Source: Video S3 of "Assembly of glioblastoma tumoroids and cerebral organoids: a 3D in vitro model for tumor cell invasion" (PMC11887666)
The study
The authors fuse tumoroids grown from patients' glioblastomas with cerebral organoids made from human induced pluripotent stem cells, and study how tumour cells behave in this brain-like tissue.

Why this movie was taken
It is one of four live recordings used to describe tumour cell movement in the assembloid, here made with tumour cells from patient SNUH-NG-65, near the border between tumoroid and cerebral organoid. Tumour cells carry lentiviral GFP (shown in grey, one panel); organoid cells are not labelled. Imaging was on a confocal high-content system at 37 °C, 5% CO2; each frame is a maximum projection of 50 planes with a stated 50 µm spacing. Images were acquired every 30 min in sessions of 90 h, but the time covered by this file is not stated, and no clock or scale bar is seen in the two frames checked. The white circle was added to mark cells to follow; its position differs between the first and last frames. Which side is tumoroid or organoid is not labelled.

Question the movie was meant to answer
How do the circled tumour cells move, change shape and relate to their neighbours over time?

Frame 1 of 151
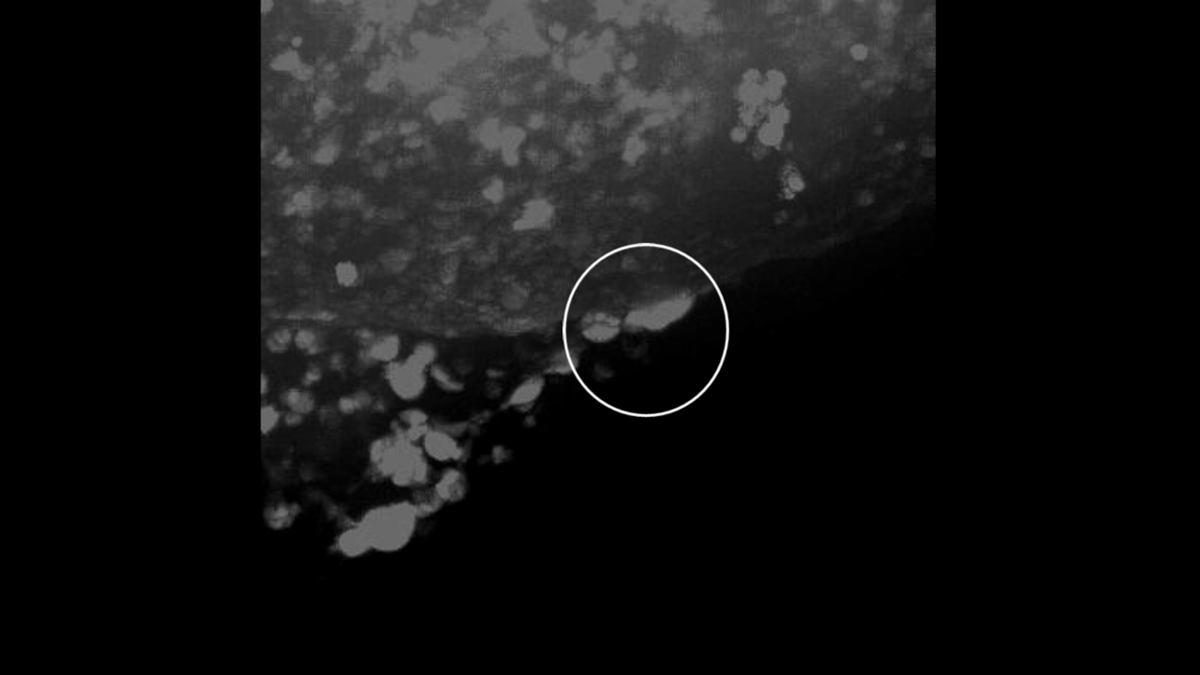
Patient glioblastoma cells are living here in and around a brain-like tissue. Only they carry GFP, so the organoid's stem-cell-derived neural cells are present but unseen, and dark areas may be full of cells. In other glioblastoma models, invading cells extend a leading process, grip matrix or neighbouring cells, and pull the soma forward with actomyosin, often along existing surfaces and sometimes linked by long membrane tubes. The recording asks whether the circled cells travel this way, alone or in contact with others.

At the start, tumour cells occupy two settings. Many lie within a dense mass with a smooth margin, where diffuse GFP probably comes from deeper or out-of-focus cells. Others form a looser group outside that margin, mostly rounded and clumped, though one spindle-shaped cell tapers into a thin process toward the clump. The circled pair sits on the margin itself: one cell is stretched along it, suggesting adhesion and polarity, while its smaller neighbour is rounder and unevenly filled. Lobed, granular clusters elsewhere could be tight cell groups or blebbing, dying cells. Shape alone does not show movement, and because depth is collapsed, cells that appear to touch may lie at different levels.

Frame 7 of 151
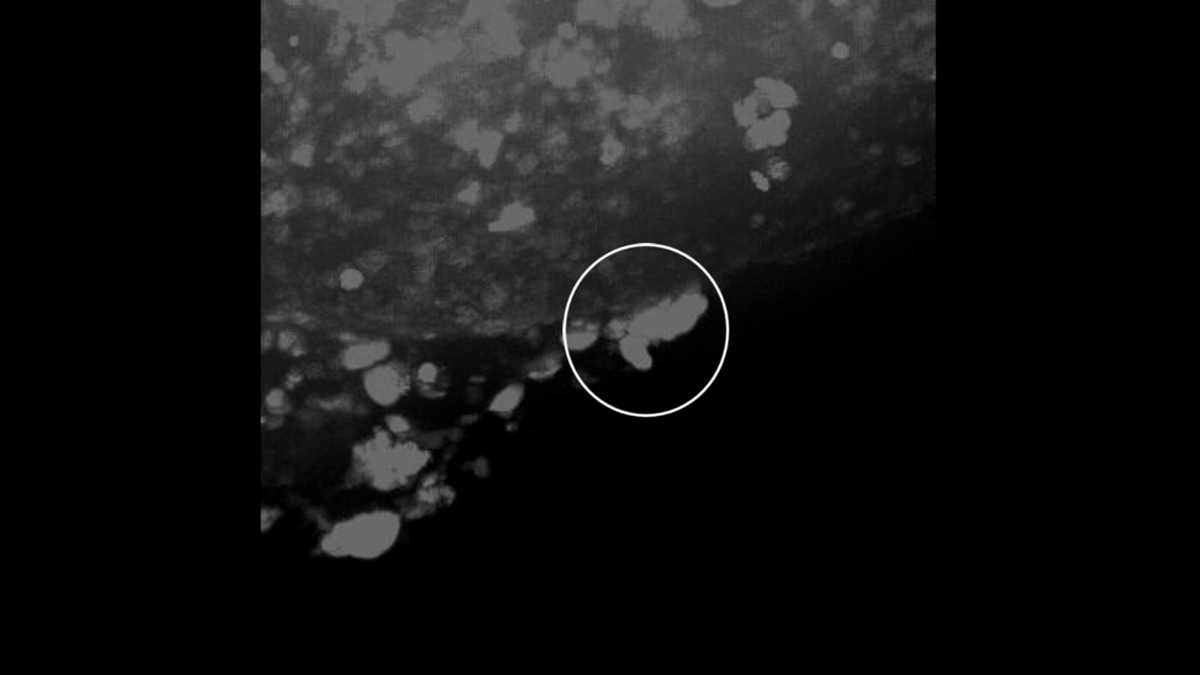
Tumour cells at the margin stay put for most of this interval, then reshape abruptly. The stretched circled cell holds its form until frame 5. By frame 6 it is bulkier and carries a side lobe, which by frame 7 projects away from the tissue, and its bright outline more than doubles in area over these two steps. A protrusion driven by actin or contractile pressure could explain the lobe, but so large a gain is hard to get from one cell, and small fragments had lain just there, so a second cell moving into contact or overlapping in projection is at least as likely. The brightest cells are clipped to one flat level, so boundaries inside the mass cannot be seen. Its smaller neighbour shifts only with the general drift of the tissue, so the burst of reshaping is not shared by the pair.

In the outer group, the spindle cell's thin process fades after frame 3 as its body shortens, suggesting retraction or breakage. A smooth oval cell breaks into lobes and becomes indistinguishable from the adjoining ragged clump, through blebbing, death or tight aggregation. Nearby, a small round body separates from a larger cell; it could be a departing cell or a shed fragment. Contacts here are being remade, without clear directed invasion yet.

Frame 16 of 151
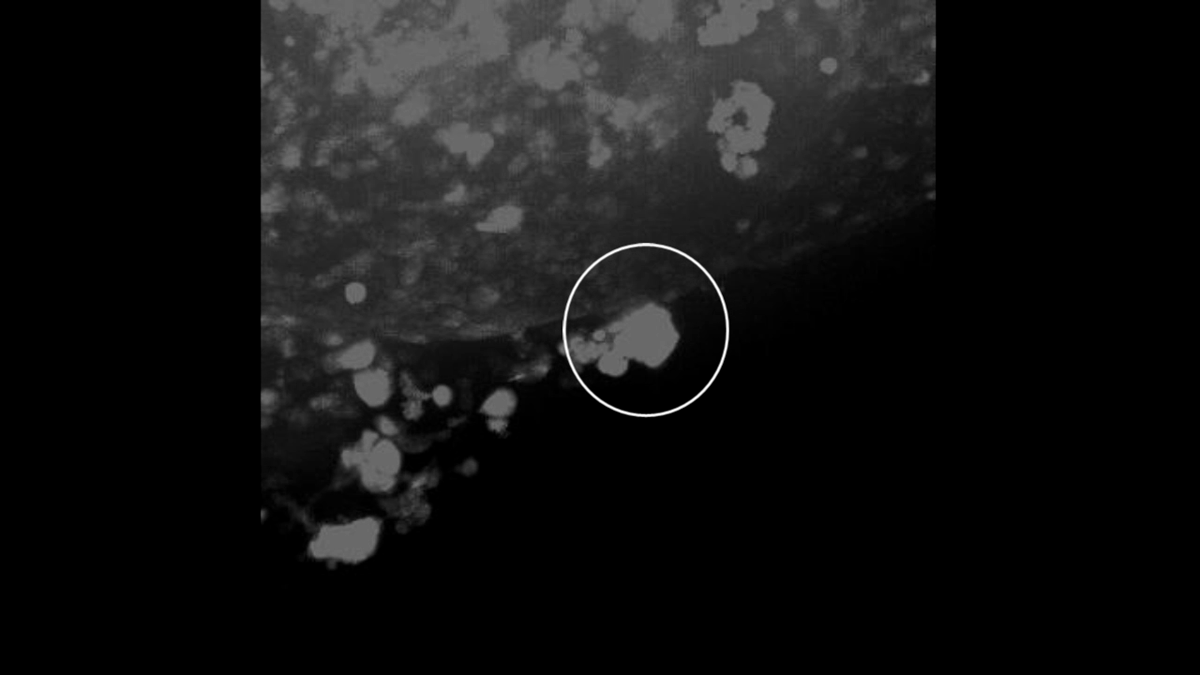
The circled mass repeatedly pushes out and takes back rounded lobes, remodelling its edge instead of migrating outward. Its side lobe broadens into the body by frame 8, when two rounded knobs already stand at the far end. These merge at frame 9, split again, become one round knob at frame 11 and two finger-like lobes at frames 12–13, shrink to one at frame 14 and are gone by frame 15 as the mass rounds up. Such cycles suggest pressure-driven blebs withdrawn by actomyosin. Ordinary blebs retract within one or two minutes (PMC4632591), however, so each frame probably samples a new set, or these are larger, slower lobes or separate overlapping cells.

The smaller neighbour, intact until frame 11, becomes ragged at frame 12 and joins the mass in projection at frame 13, then gives way to a cluster of small round bodies. This could be blebbing, fragmentation during death, or cells regrouping, so the pair does interact or overlap.

In the outer group, the former spindle cell rounds up and gains a granular appendage. The small round body moves against the drift, a thin strand linking it to granular material, so it may remain tethered. Inside the tissue, two small bodies draw up against a ring-shaped cluster, suggesting local aggregation.

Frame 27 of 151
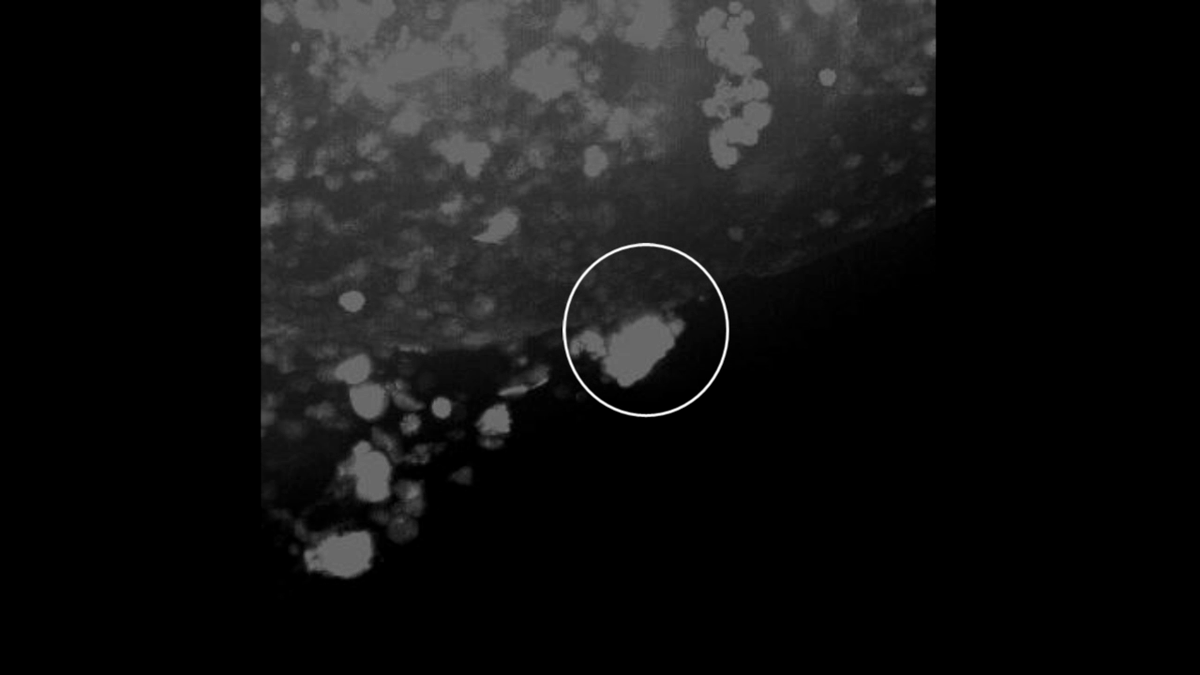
The tumour cells keep rearranging their contacts without leaving the border. Beside the circled mass, the small round bodies spread out at frame 18, then pack tightly against it by frame 21. By frame 27 a ragged remnant stands nearly apart, while the main mass has lengthened obliquely, with one end pointing away from the tissue. Its overall displacement roughly matches the tissue's drift, so this is reshaping, not migration. Regrouping looks more likely than simple death by fragmentation, though blebbing could contribute.

Inside the tissue, the ring-shaped cluster and the group above it close their gap by about frame 24, forming a continuous chain of rounded cells. The group does most of this: its near edge advances by more than one cell diameter while the ring's facing edge moves about half a diameter to meet it, and the tissue around them hardly shifts. This suggests active convergence, probably through cell–cell adhesion and contraction, unless they overlap at different depths.

In the outer group, the small round body's strand disappears by frame 20 and the granular material becomes a compact ball, so any tether was temporary. The former spindle cell stays round, then turns ragged by frame 27. Next to it, a dim elongated cell lying between it and the circled mass flattens into a thin rod along the margin.

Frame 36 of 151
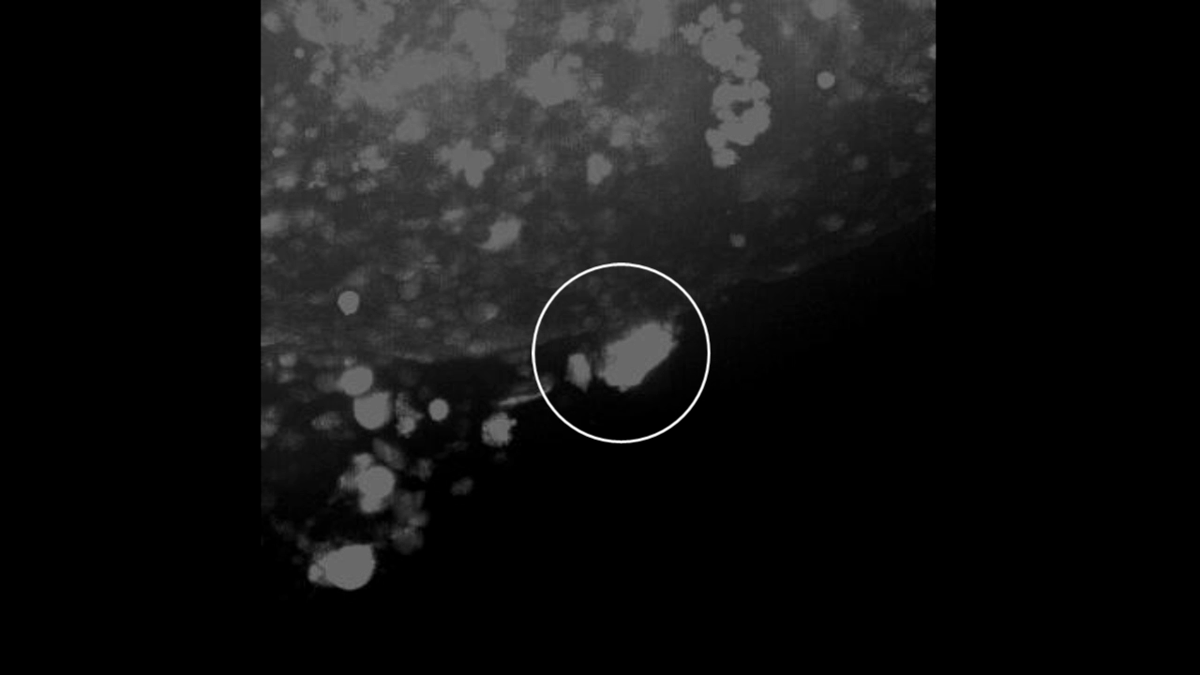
The small neighbour of the circled mass pulls itself back into one coherent cell and breaks away. Its ragged, granular pieces still bridge to the mass at frame 30, but it is compact with a thin gap by frame 33. After lying close again at frame 35, it stands clear at frame 36, tapered and displaced outward beyond the tissue's drift. Reversible blebbing or regrouping followed by loss of adhesion fits this better than death by fragmentation, though one detachment is not yet migration. The main mass stays put, its edge still fluctuating, so it is not leading its neighbour.

In the outer group, the former spindle cell becomes knobbly around frames 29–30, then compacts again but stays rough. This favours ongoing blebbing over the steady decline suggested earlier, without excluding damage. The nearby granular ball loosens again, so its compaction was temporary.

Inside the tissue, the chain stays joined while the ring's lumen-like gap widens, suggesting that its cells rearrange without separating. A tapered cell shortens its tail, probably by retraction.

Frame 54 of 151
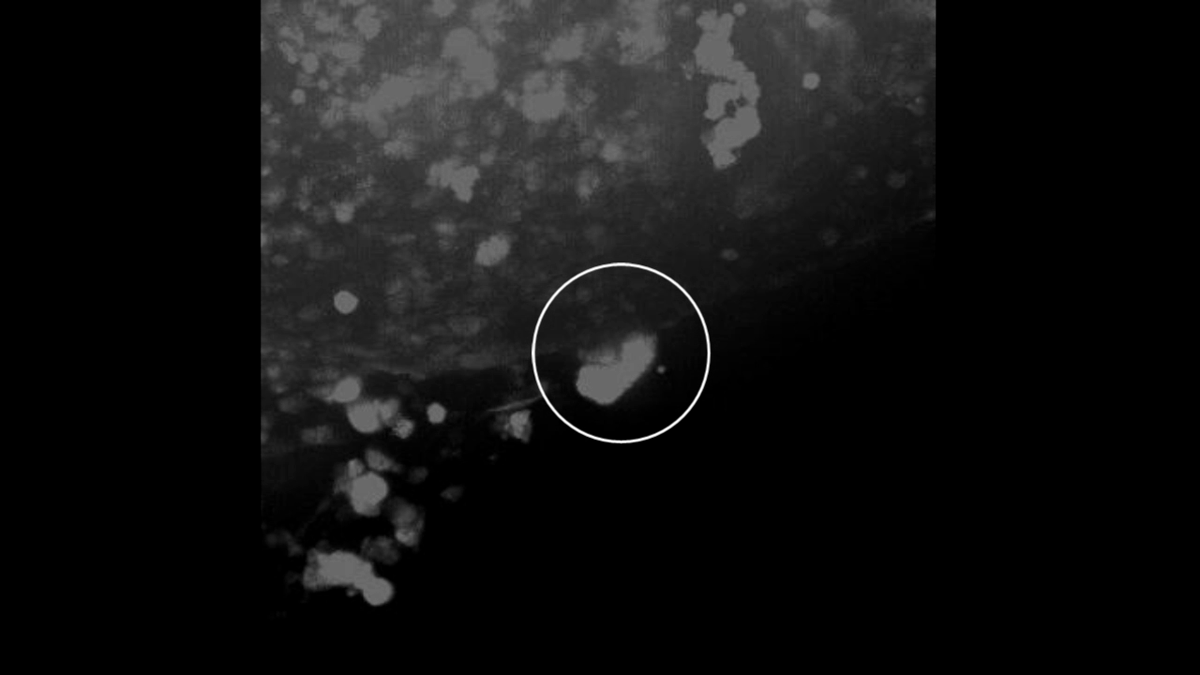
The tumour cells at the border keep re-forming contacts without invading. Inside the circle, the neighbour rejoins the mass by frame 39, so its departure was temporary. Its rounded end folds against the mass by frame 45, and by frame 54 the two form a compact, unevenly filled body with a small fragment nearby. Adhesion and contraction probably draw them together, though overlap in depth remains possible; net displacement still roughly follows the tissue's drift.

In the outer group, the small round body turns knobbly within one frame at frame 43, stays so to about frame 49, then smooths again, which fits reversible cortical blebbing. The former spindle cell blebs more strongly and shifts along the margin toward the mass, against the drift. By frame 54 it is smaller with a faint remnant behind it, so damage now seems likelier. A large round cell or cluster farther out abruptly lobes at frame 51 and has extended a rounded body by frame 52: possibly division, a large bleb or an emerging neighbour.

Inside the tissue, the ring's gap narrows again, so its earlier widening was transient.

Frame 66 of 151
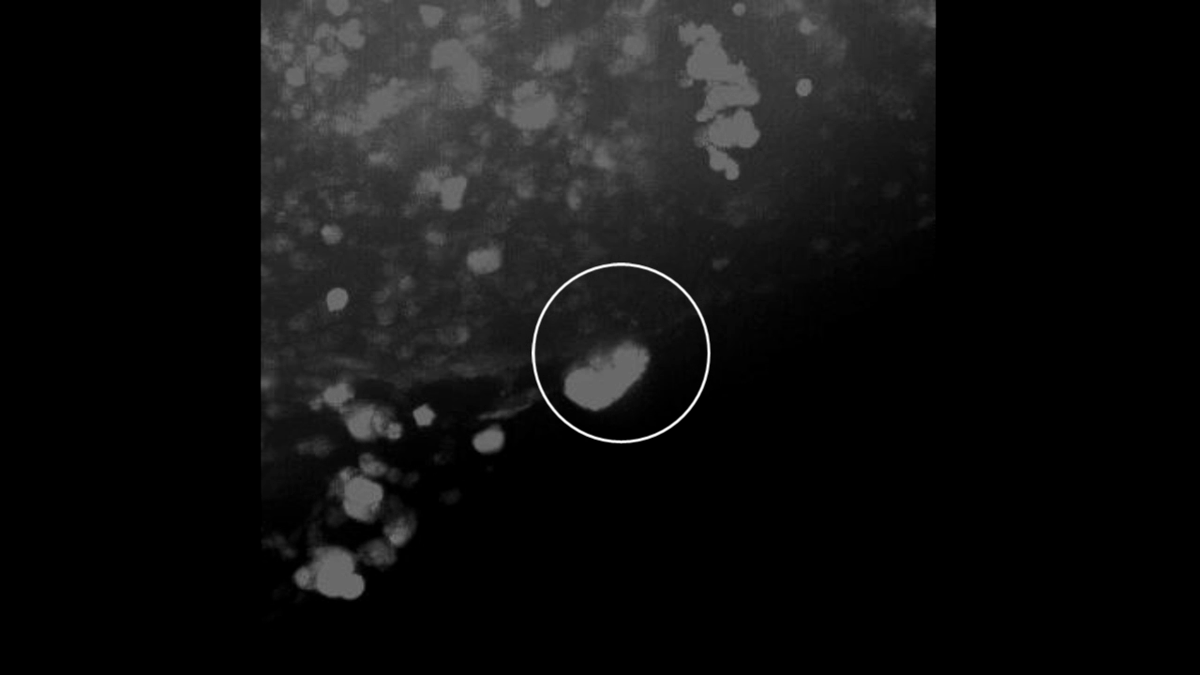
The outer tumour cell that had looked damaged recovers a coherent shape. The former spindle cell sheds or withdraws its ragged surface by frame 60, then becomes a smooth oval by frames 62–64. It also moves back along the margin, away from the circled mass and beyond the tissue's drift. This corrects the earlier lean toward damage: its blebbing was reversible, probably through renewed coupling of the actin cortex to the membrane. Whether it crawled or was pulled is unclear, since no leading process is visible.

Farther out, the rounded body nearly detaches at frame 56, then merges back by frame 60 as the cluster compacts. A loosely attached neighbour or large bleb now fits better than a completed division.

The circled mass becomes more smoothly bean-shaped, while its small fragment vanishes early. It still only drifts with the tissue, so cohesion prevails over invasion. Inside, the ring opens into a zigzag chain whose lowest rounded cells extend outward, so its contacts also remain changeable.

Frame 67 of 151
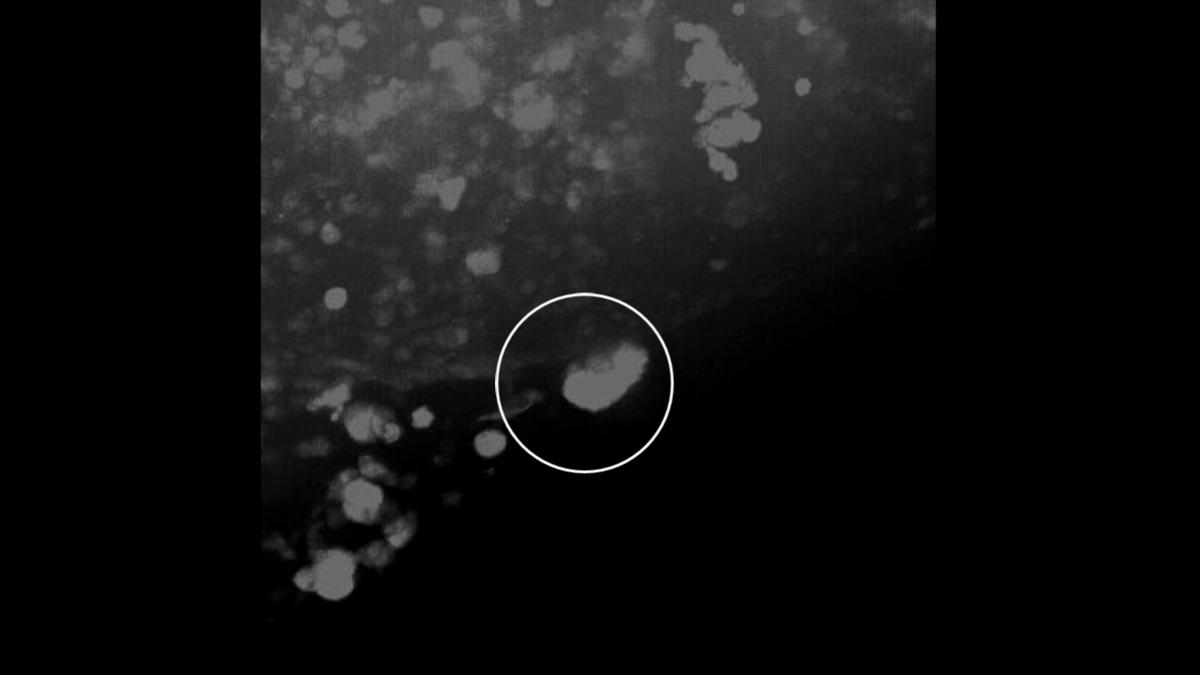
The circled tumour mass holds its bean shape and its place at the border, so the circle's jump is a change of annotation, not cell movement. The new position takes in part of a faint, slender structure along the margin between the mass and the former spindle cell. This is a tumour cell: it can be followed back to the elongated body that lay here at the start, later flattened into a thin rod and dimmed. Its end nearer the mass now looks broader, with a dim centre, while the other end tapers. It is probably stretched along the tissue edge by adhesion at its ends, though it could also be losing GFP or sinking out of the imaged depth. A gap remains between it and the mass, so contact is not shown.

The former spindle cell becomes rounder and still shows no leading process, which supports its recovery but not crawling. In the outer group, the large cluster's rounded lobe disappears into its main body, through bleb retraction or a neighbour shifting behind it, and a cell near the tissue edge puts out small rounded buds. Shape thus changes between single frames without sustained travel.

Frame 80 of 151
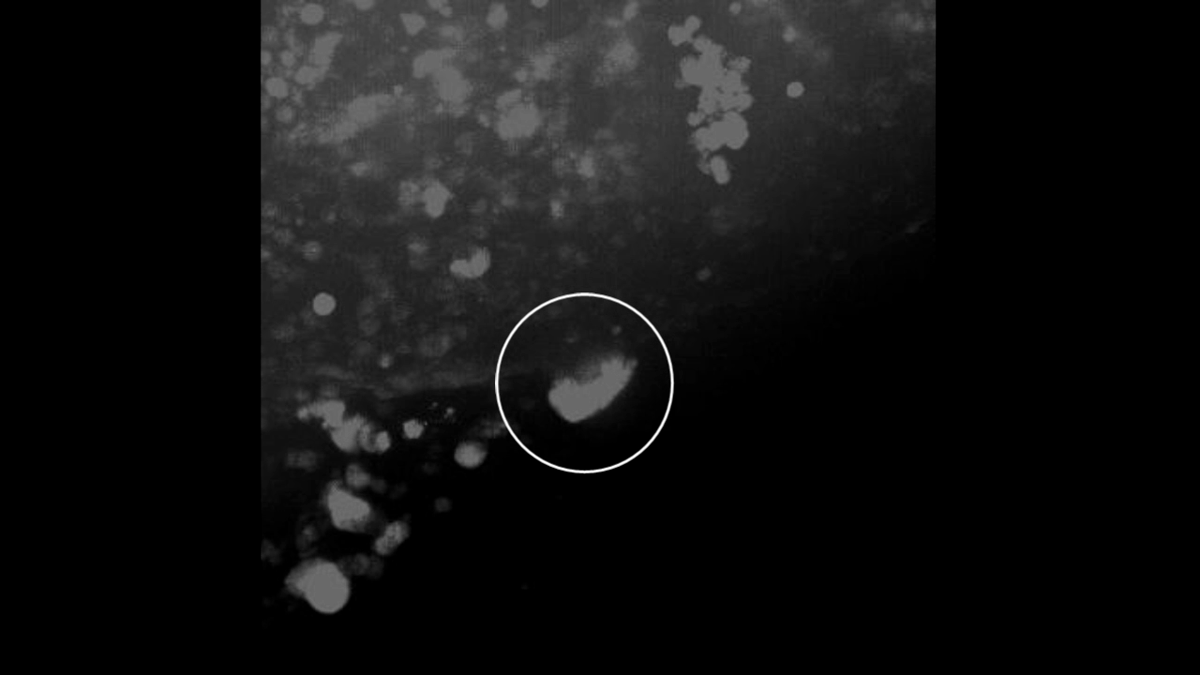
The thin tumour cell along the margin breaks apart. It stays slender to frame 69, is ragged by frame 70 and is reduced to faint rounded beads at frame 71, then leaves only scattered pieces and a dim smear beside the former spindle cell. Having dimmed and thinned for much of the recording, it may have died and fragmented, or lost its hold under tension and beaded; nothing here reports death directly. No lasting bridge to the circled mass formed.

The small round body near it buds a tiny particle at frame 70, and several such particles then detach and disperse while the parent stays compact. This suggests shedding of blebs or vesicles rather than collapse of the whole cell.

The circled mass narrows into a crescent, hollowing on its tissue-facing side. It shifts slightly farther outward than the deeper tissue, but without a leading process, so invasion is not shown. Inside, the chain becomes more beaded, through blebbing or loosening contacts, and a rounded cell becomes two-lobed; whether it is dividing is unclear.

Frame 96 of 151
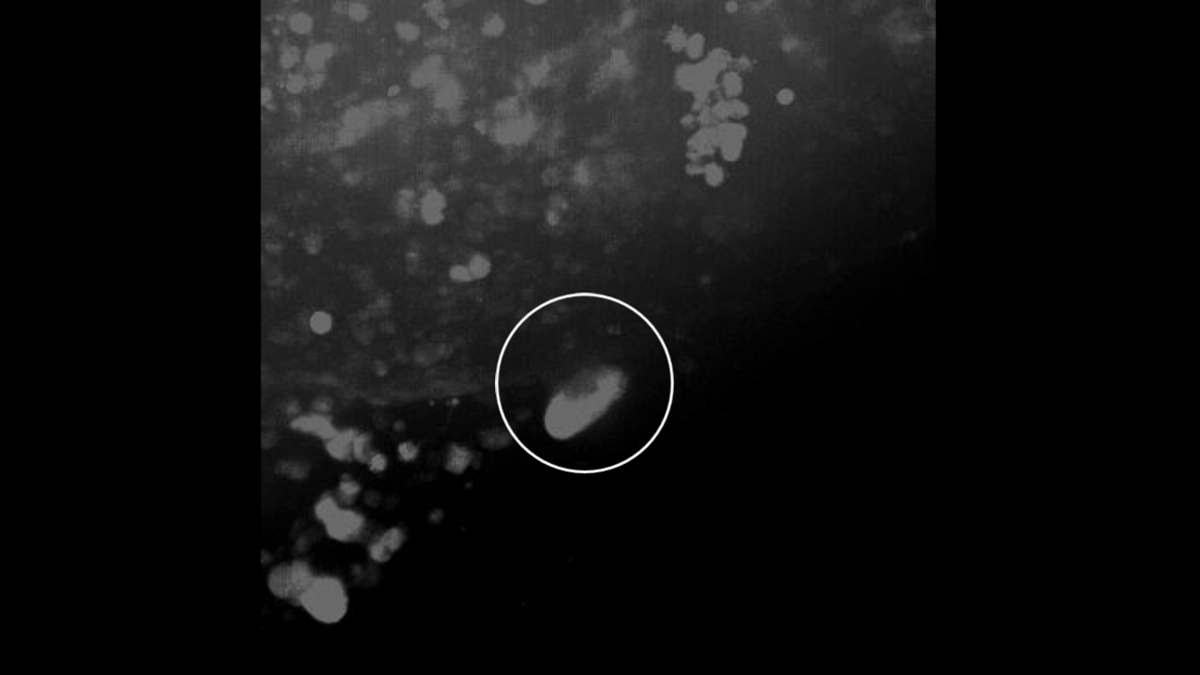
The circled tumour mass stays a crescent and lengthens slightly instead of rounding or invading. Its brightly filled part goes from about 2.2 to 2.5 times as long as wide, the end facing the former spindle cell becomes blunt and smooth, and the far end stays narrow and frayed. The tissue-facing hollow persists as a dim pocket, perhaps a thinner part of the cell or one lying deeper. The mass moves outward a little more than most nearby cells and shows no leading process.

The former spindle cell loses its recovered shape, so that recovery was temporary. It curls around a notch at frame 85, turns lumpy by frame 88, and ends smaller, dimmer and ragged. Renewed blebbing is likely, but lasting damage is again possible. The smear beside it condenses into a faint oval, perhaps a surviving cell or regathered debris.

Farther out, a dim taper on the large cell rounds into a separate-looking body by frame 95. It lies on the side opposite the earlier protruding body, so it may be a different neighbour. Inside, chain cells become more distinct as gaps open, and the two-lobed cell resolves into two unequal touching bodies, without proof of division. A lone round cell moves steadily toward the margin faster than nearby tissue, staying nearly round, so it may be carried passively.

